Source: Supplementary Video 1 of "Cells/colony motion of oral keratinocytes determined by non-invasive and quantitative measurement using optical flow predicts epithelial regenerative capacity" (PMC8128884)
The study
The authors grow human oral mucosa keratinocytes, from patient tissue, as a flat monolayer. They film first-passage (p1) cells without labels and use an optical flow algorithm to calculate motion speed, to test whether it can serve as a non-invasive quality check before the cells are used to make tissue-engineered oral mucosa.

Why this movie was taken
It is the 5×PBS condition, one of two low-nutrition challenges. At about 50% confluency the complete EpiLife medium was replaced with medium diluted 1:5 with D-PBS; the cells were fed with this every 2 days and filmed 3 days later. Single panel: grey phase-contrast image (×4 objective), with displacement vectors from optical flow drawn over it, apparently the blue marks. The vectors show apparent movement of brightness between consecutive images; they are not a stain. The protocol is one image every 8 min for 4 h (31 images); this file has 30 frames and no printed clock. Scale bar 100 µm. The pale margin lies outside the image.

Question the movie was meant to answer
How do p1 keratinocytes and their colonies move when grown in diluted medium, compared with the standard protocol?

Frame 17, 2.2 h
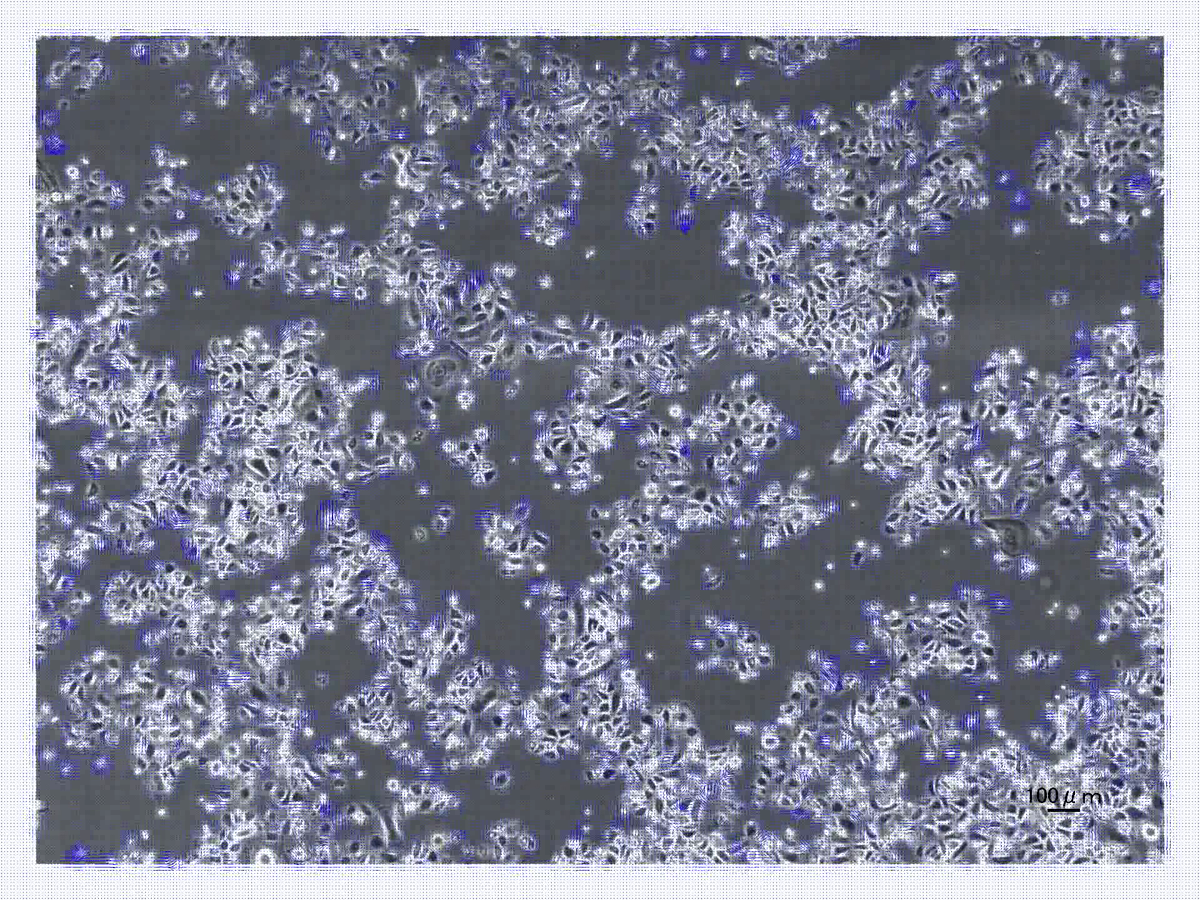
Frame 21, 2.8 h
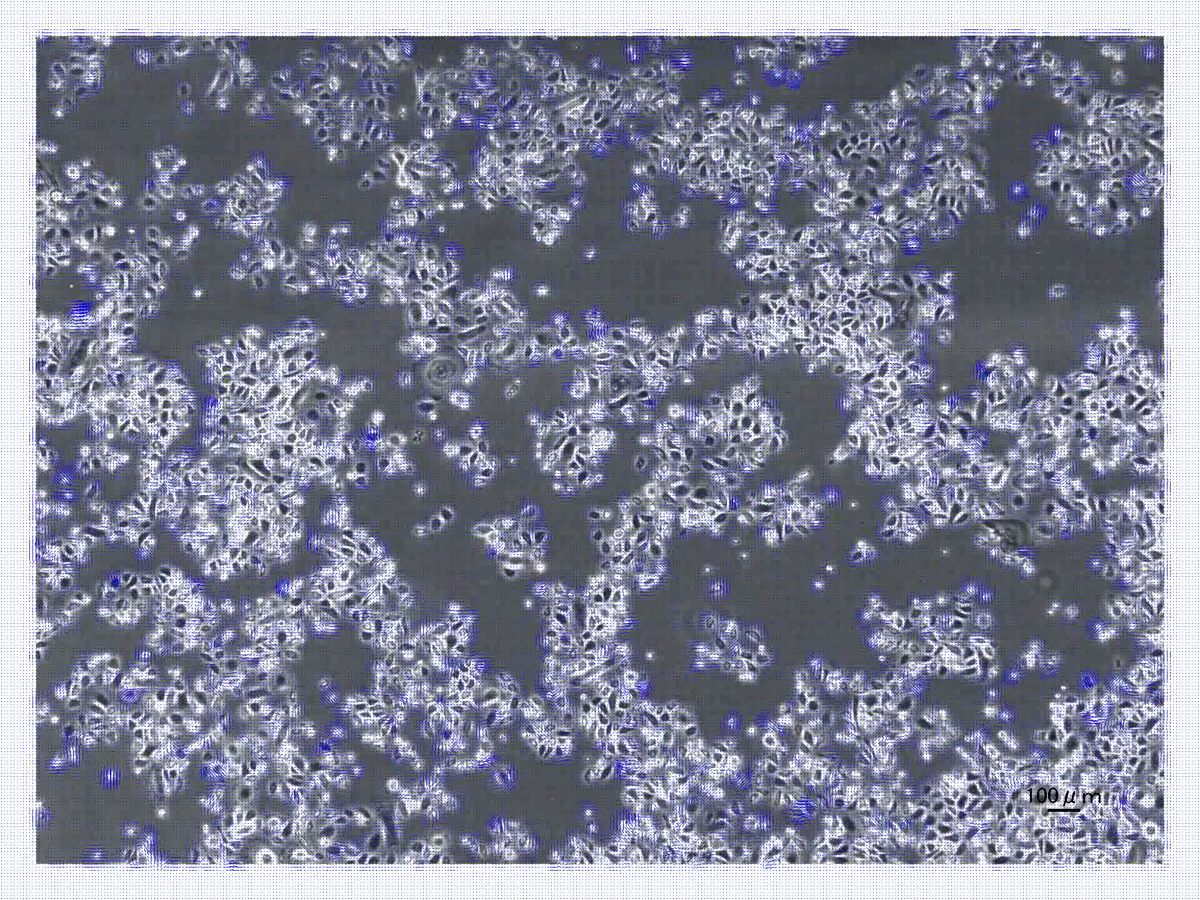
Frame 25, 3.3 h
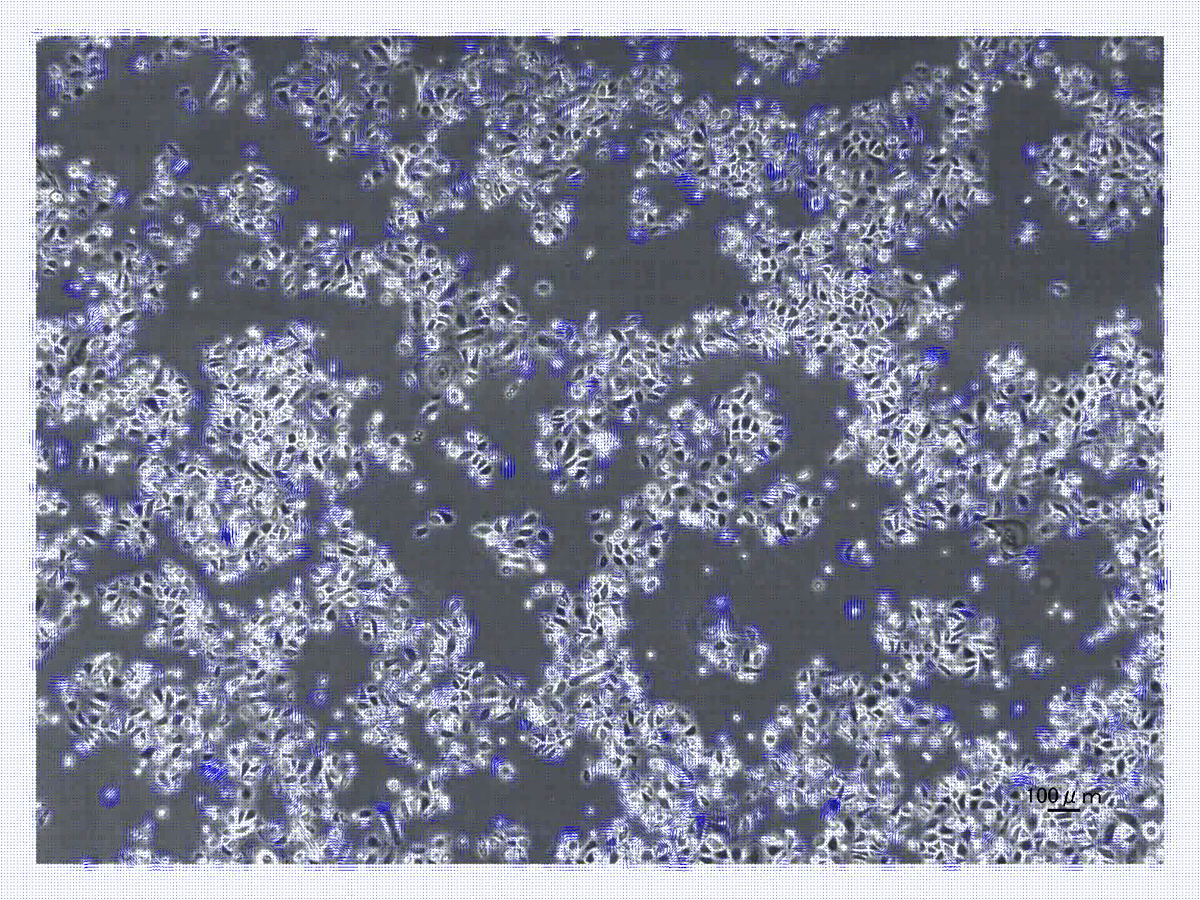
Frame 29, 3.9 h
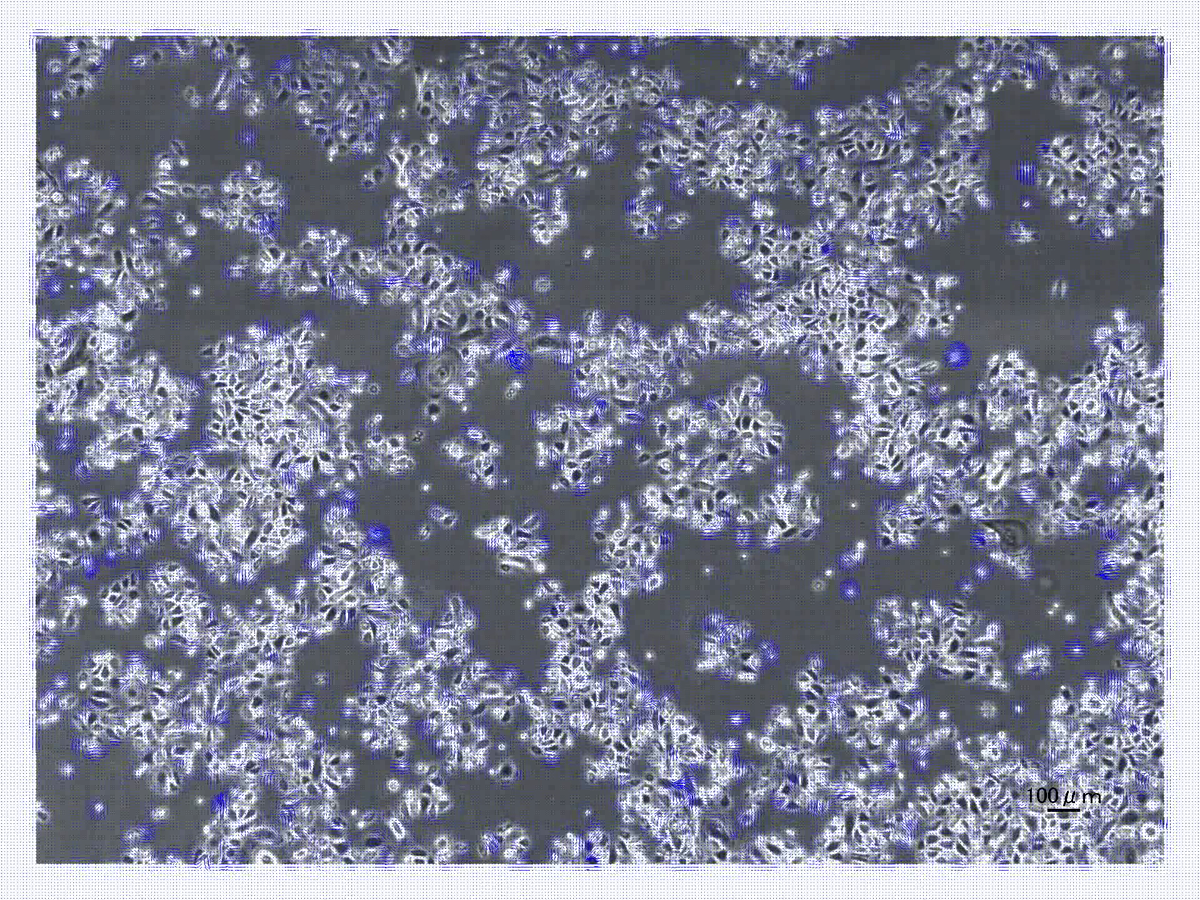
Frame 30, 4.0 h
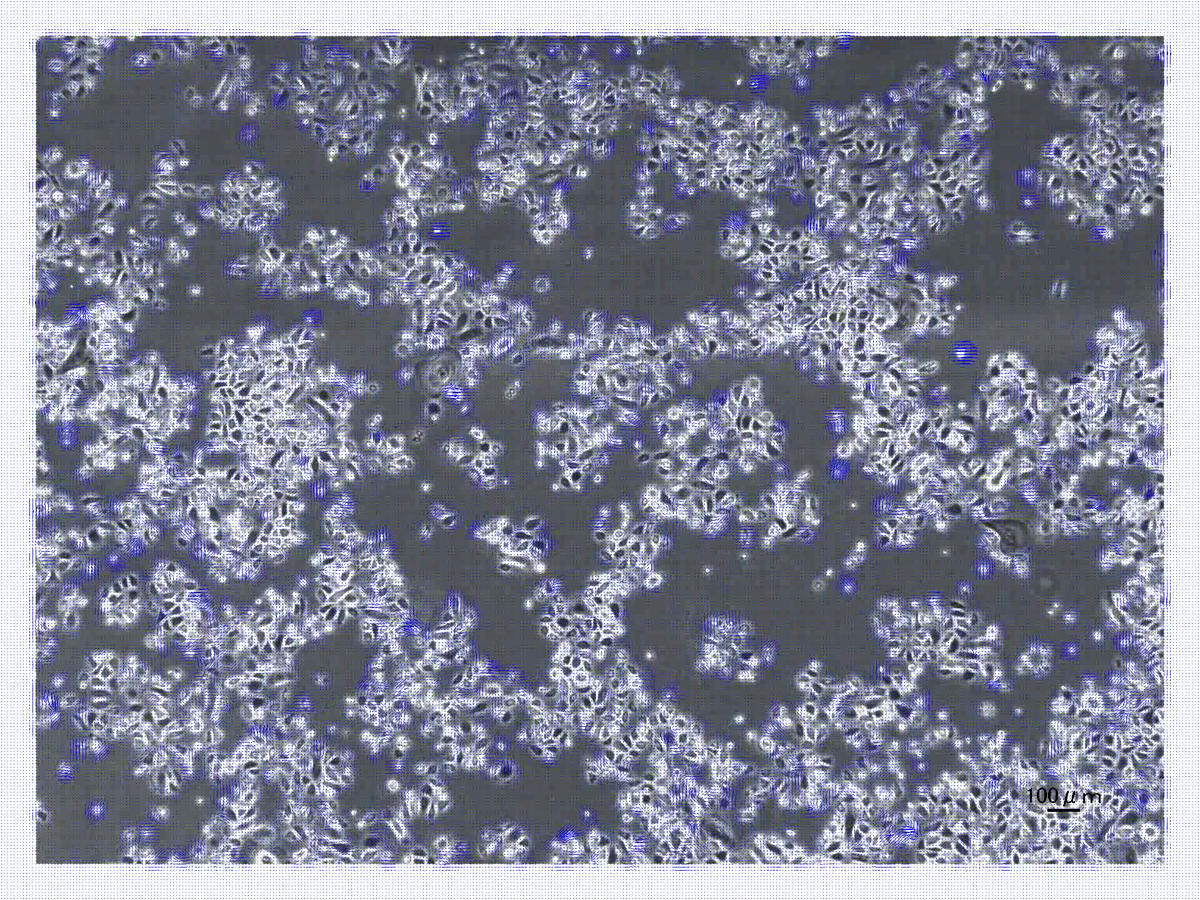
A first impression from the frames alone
Round, halo-bright single cells travel steadily in nearly straight paths after leaving a colony. The cell that left the island moves a similar short step in the same general direction in almost every interval for about an hour, and keeps a round outline with no resolved lamellipodium. A second round cell travels in a different direction while small bodies nearby stay fixed, so bulk drift is unlikely. Keratinocyte crawling is usually linked to a flattened, polarised shape. Steady motion of a round cell could be low-adhesion or bleb-based migration, a lamellipodium too thin for x4, or rolling of a loosely attached cell. If it is active, diluted medium may favour a switch to a low-adhesion mode.

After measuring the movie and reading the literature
Lone mouth-lining cells glide straight; roundness is doubtful
Eight single mouth-lining cells in diluted medium were tracked gliding in straight lines, but many more did so in the one normal-medium movie, and the arrows drawn on the film hide whether the gliding cells are truly round.

Two tests the idea needs cannot be run: 5xPBS footage without vectors, and any label, dye or inhibitor. What follows separates motion, which is seen, from shape and mechanism, which are not.

Motion: the named cell leaves the island at frame 22 and from frame 23 to 30 travels 108 µm in 56 minutes in seven similar steps, straightness 0.98, about 2 µm/min. One nearby body stays fixed, another creeps the opposite way, and a second cell travels right past a motionless speck. Drift is excluded. Eight tracked cells meet one criterion, with mixed headings.

Shape: every frame carries vectors, which paint a disc around fast objects. Video 5 is raw standard footage and Video 6 the same footage with vectors. Lenses in Video 5 become discs in Video 6. Of 27 Video 6 travellers with overlay aspect ratio below 1.2, 20 had raw ratios above 1.3 and 23 lay more than 60 degrees across their path. In raw footage 51 of 53 straight travellers moved with the long axis nearer sideways than forward. This resembles the D-shaped gait of human keratinocytes and the fish keratocyte body. The thin front is inferred; I did not resolve it, and a motion-averaged image did not show it.

Against this: the eight 5xPBS travellers are rounder than standard ones under the same overlay (median 1.18 versus 1.22, p=0.005), still so against 46 cells matched for size and contrast (p=0.009), and their cores are smaller. Only 1 of 67 standard travellers is as round as 1.10, and it had a compact raw core; 2 of 8 here are. Ten of 67 standard travellers have raw core ratio 1.25 or less; of the six inspected most still show a lens outline. So compact bodies at 5xPBS remain possible, from one field and eight cells.

Dilution: straight travellers number 69 in standard medium, 8 at 5xPBS and 0 at 20xPBS; no feeding gives 31 at 4 days and 1 at 7 days. One field each and unequal free-cell density make this a direction only. It agrees with the whole-field speeds in Fig 3 and speaks against dilution promoting the behaviour.

All eight figures and the supplement were viewed; none reports single travelling cells. Verdict: real, ordinary straight travel in eight cells; roundness unproven; a dilution-induced low-adhesion or bleb mode is not supported, though a small change in spreading is not excluded.

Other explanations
1) Active crawling with a truly more compact, less spread body under dilution: about 15%. For: roundness and core-size differences, surviving matching. Against: n=8, one field, no raw file, vector length not matched.
2) Round low-adhesion or bleb-based migration favoured by dilution: about 5%. For: target overlay AR 1.07, below all 67 V6 movers but possibly one. Against: straight travellers 69 in standard, 8 at 5xPBS, 0 at 20xPBS; no blebs resolved; a few near-round movers also occur in standard medium. Blebbing and adhesion are untested.
3) Passive rolling or drift of a loosely attached cell: about 4%. For: round look; no viability dye. Against: nearby bodies fixed or moving oppositely, mixed headings in 8 cells, even steps. Rolling of a single cell is not directly excluded in V1.
4) Overlay or tracking artefact creating the motion itself: about 1%. The bright core moves 108 µm, and comparable tracks exist in raw V5.

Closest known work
NEAREST: PMC7067805 (opened at passages): single primary human epidermal keratinocytes migrate spontaneously in a D-shape with a large lamellipodium at 0.66-0.89 µm/min, directionality split at 0.84; on soft substrate they elongate perpendicular to migration and go faster and straighter. Same: straight solo travel, sideways long axis (in V5). Differs: skin cells, fibronectin-coated, slower, high magnification, full medium. Left as new: only a possible slight compactness at 5xPBS, unproven.
PMC10881163 (opened at passages): human epidermal keratinocytes move persistently with a fan shape and a broad stable rear; growth-factor stimulated, no dilution.
PMC12582641 (opened at passages): fish keratocytes, rugby-ball body behind a crescent lamellipodium; other species.
PMC10392064 (opened at passages): EGF/EGFR drives oral keratinocyte motion, basal medium gives low motion; no single-cell shape.
PMC6904747 (opened at passages): optical flow of keratinocyte colonies; no round solo cells in the passages.
PMC4328143 (abstract only): stable-bleb migration in zebrafish cells. One search for bleb or rounded migration in keratinocytes under deprivation surfaced no match.

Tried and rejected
A first detector that excluded blue pixels failed to find the target and was replaced. Orientation on V6 or V1 was rejected: vectors drawn along the path bias the long axis (V6 37 deg versus raw 80 deg). An early unfiltered axis measure on blurred V5 gave only a weak sideways bias (median 62 deg, 52% >60); the raw-core measure on straight movers is stronger. The motion-aligned average did not show a lamella and its core was slightly longer along the path than across it (rms 2.39 versus 2.02), against the raw-core result, because it averages smeared positions and halos of all tracks (the reason is inferred). An explanation of the V1 roundness by size and contrast alone was tested and failed (p=0.009). An AR run crashed on an empty V2 list and was rerun. V4 tracks are mostly non-moving cells.

